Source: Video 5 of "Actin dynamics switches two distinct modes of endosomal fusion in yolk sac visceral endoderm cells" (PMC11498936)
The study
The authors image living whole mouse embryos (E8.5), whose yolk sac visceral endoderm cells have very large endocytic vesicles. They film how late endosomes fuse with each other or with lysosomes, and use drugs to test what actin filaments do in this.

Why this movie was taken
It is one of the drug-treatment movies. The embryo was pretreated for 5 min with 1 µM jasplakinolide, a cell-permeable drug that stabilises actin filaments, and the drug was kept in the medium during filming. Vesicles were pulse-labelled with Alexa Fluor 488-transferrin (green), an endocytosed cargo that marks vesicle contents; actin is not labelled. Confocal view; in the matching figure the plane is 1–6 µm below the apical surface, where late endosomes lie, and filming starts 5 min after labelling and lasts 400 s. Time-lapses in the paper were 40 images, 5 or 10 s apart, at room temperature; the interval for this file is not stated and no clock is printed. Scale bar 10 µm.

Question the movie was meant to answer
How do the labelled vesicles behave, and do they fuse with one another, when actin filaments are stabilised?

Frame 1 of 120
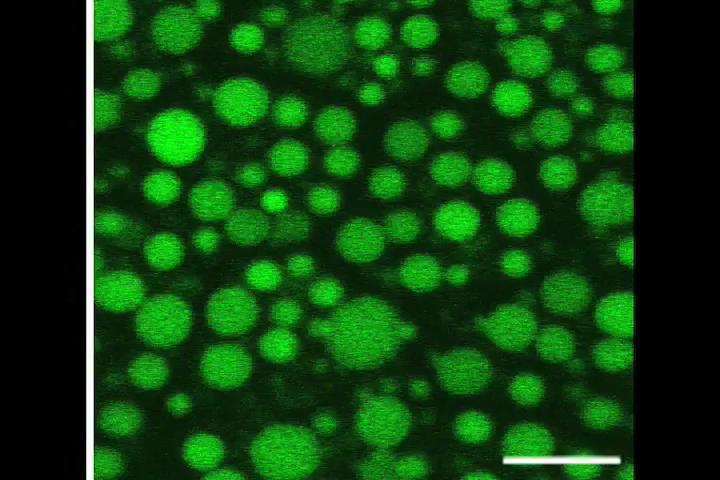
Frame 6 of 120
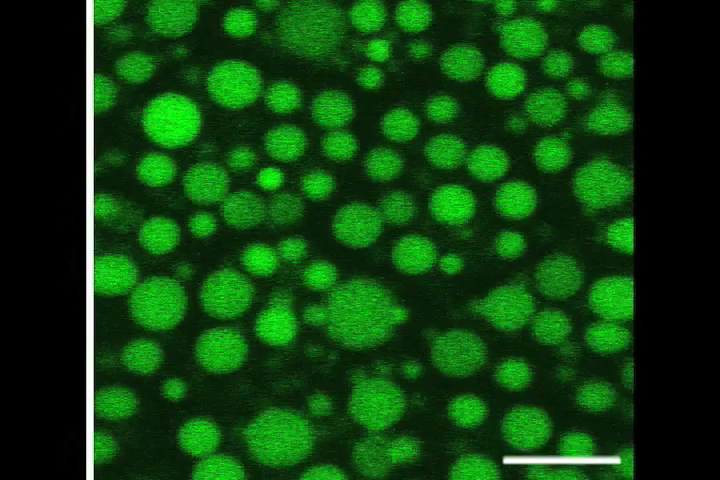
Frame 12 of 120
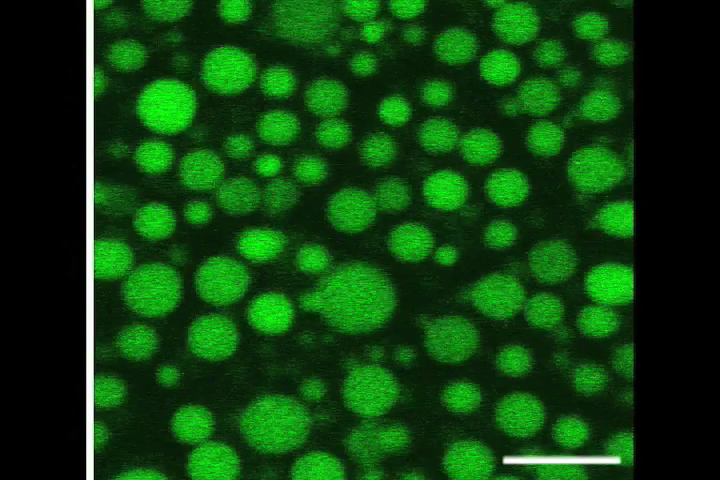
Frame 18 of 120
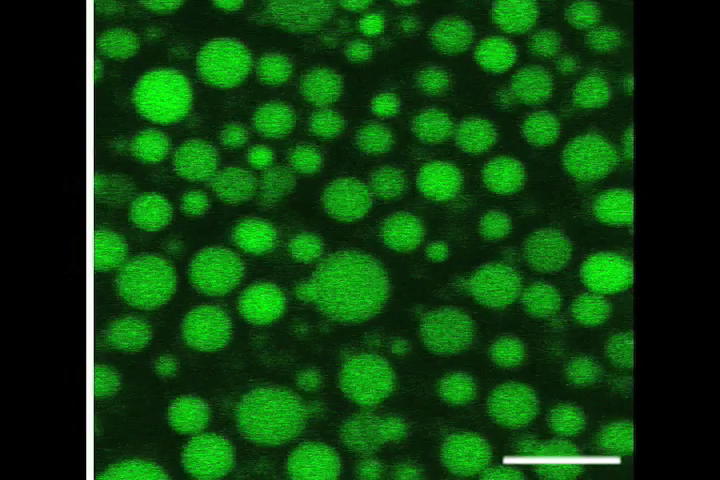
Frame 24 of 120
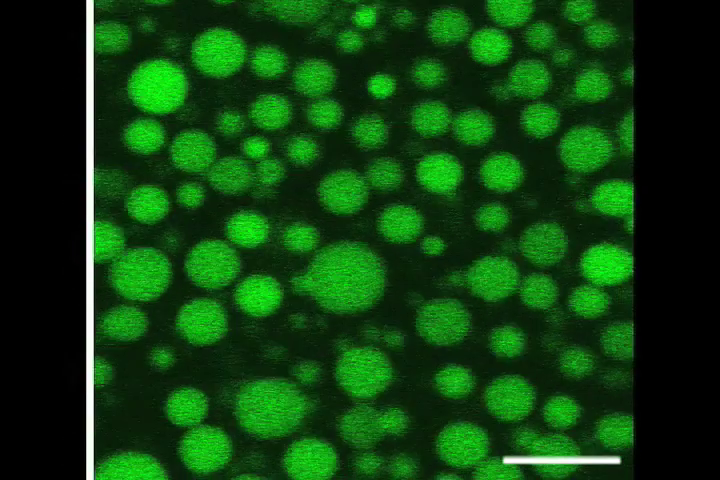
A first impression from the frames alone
Neighbouring endosomes shrink one after another at the same place. Seen: a small bright compact vesicle is already there at the start and slowly fades. The dim endosome beside it compacts at about frame 24 and disperses by 36-44. The next dim endosome in the chain then compacts in frames 51-66 and fades from about 77. The fourth, larger neighbour stays round throughout. Inference: the sequence suggests a shared local consumer, for example one lysosome under the cluster that engages endosomes in turn, or local spread of a maturation state. Chance clustering among about ten events in the field is possible.

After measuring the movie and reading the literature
Neighbouring endosomes drain in turn, probably by chance
Two neighbouring digestive compartments in a mouse yolk sac cell shrink one after the other by a known slow draining into lysosomes, and in three movies such draining compartments lie no closer together than random picks would.

Visceral endoderm cells of the yolk sac carry big late endosomes above bigger lysosomes. In a jasplakinolide-treated embryo, the first reader saw touching endosomes in one chain shrink in turn and suggested a shared lysosome or a spreading state. No lysosome is labelled here, so the cause cannot be tested directly; only the placing of events can.

Two of the three claimed shrinkers hold up. The film has 40 unique images. The middle dim endosome keeps a 19 px radius for 16 images, then falls to 10 px within about nine while its brightness rises from about 140 to 246, and then fades. Its right-hand neighbour does the same about 100 s earlier. The larger left-hand neighbour stays round and steady, so focus drift cannot explain the pair. The small bright vesicle keeps a radius near 11 px and only dims, as other small vesicles in the field do. It may be the end of an earlier event, but that is inference.

Each event is the paper's heterotypic fusion: a late endosome joining a lysosome shrinks, brightens, then empties. Its frequency at 5 min with 1 µM jasplakinolide is plotted. In the text read, neighbour order was not examined.

I tested it. In the main movie, 10 events among 62 endosomes lie 89 px from the nearest other event, against 95 px by chance (p=0.37). Video 7 gives p=0.92 with 23 of 65, and video 2 gives p=0.79 with 8 of 38. Video 1, untreated at 5 min, had 0 of 41. A pair as close as this one arises in about 65% of random draws, and a chain of three, if the bright vesicle counts, in 20%.

Some measurements point the other way. In untreated video 2, a group of neighbours shrinks at staggered times over a spreading haze that looks like a filling lysosome. A five-event list picked by hand after seeing it is tighter than chance (p=0.026), but the choice was not blind. The tests would catch strong neighbour recruitment in 84-95% of simulations but moderate recruitment in only 55-68%.

Conclusion: real events of a known kind whose neighbouring order is compatible with chance in all three movies that have events. A few large lysosomes serving all endosomes of a cell, as the paper draws, would also give such runs without one fusion triggering the next. Weak coupling stays open until lysosomes are labelled in 3D.

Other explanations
1. Shared lysosome under the cluster sets the order (about 20%). For: large lysosomes lie below the late endosomes (Fig. 1); in untreated video 2, S shrinks in images 0-10, P about 6-21, Q from about 24, R from about 36, while haze spreads below them, and this hand-picked group is tighter than chance (p=0.026, post hoc); a ring of shrinkers around dim haze in video 7. Against: no clustering in three automatic or eye-verified tests; haze test at the A-B-C site uninformative (146 px, change -2.1). Sharing a lysosome would be anatomically ordinary and would not show that one fusion triggers the next.
2. Local spread of a maturation state (about 5%). B and C start dim. Shrinkers in the main movie had lower median brightness (150 against 176, nominal p<0.001), but four of the ten were hand-added with a nominal 150, so that p value is not usable; in video 7 shrinkers start brighter (210 against 141).
3. Focus drift or display artefact: rejected for B and C, whose peaks rise as the radius halves while D is steady; plausible for A.
4. B fusing into C, or C into D: not supported; D does not grow.

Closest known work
PMC11498936 (opened; source) is the nearest: same events, signature and drug condition. What is left is only the neighbour-order test, and that came out negative.
PMC10629499 (opened, searched passages; yolk sac VE trafficking and autotaxin): same cells; the passages returned have no single-endosome fusion order.
PMC5026700 (not opened; abstract opening): late endosomes and lysosomes kiss or fuse to make endolysosomes; general background.
PMC6629654 (not opened; abstract opening): VE endocytosis with numerous apical vacuoles/lysosomes.
Kawamura et al. 2012 (cited by the source for engulfment in E6.5 VE; not found in the searches, not opened).

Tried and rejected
Haze under A-B-C as evidence for one lysosome: too few clear pixels; haze rose +4 to +12 near events 56, 54, 50 and 23 (random 95th percentile 5.5), so suggestive at some other sites only. A check returned only the video 7 montage; video 7 was rerun from saved tracks and videos 1 and 2 were run later with a faster detector. In video 2 hand-seeded tracking, P, S and U lose meaning after the vesicle vanishes. The main-movie automatic list had false positives from focus or edges and was replaced by an eye-verified list. Dimness as predictor: contaminated in the main movie, opposite in video 7. Event lists for videos 2 and 7 used in the tests are automatic, not all checked by eye.

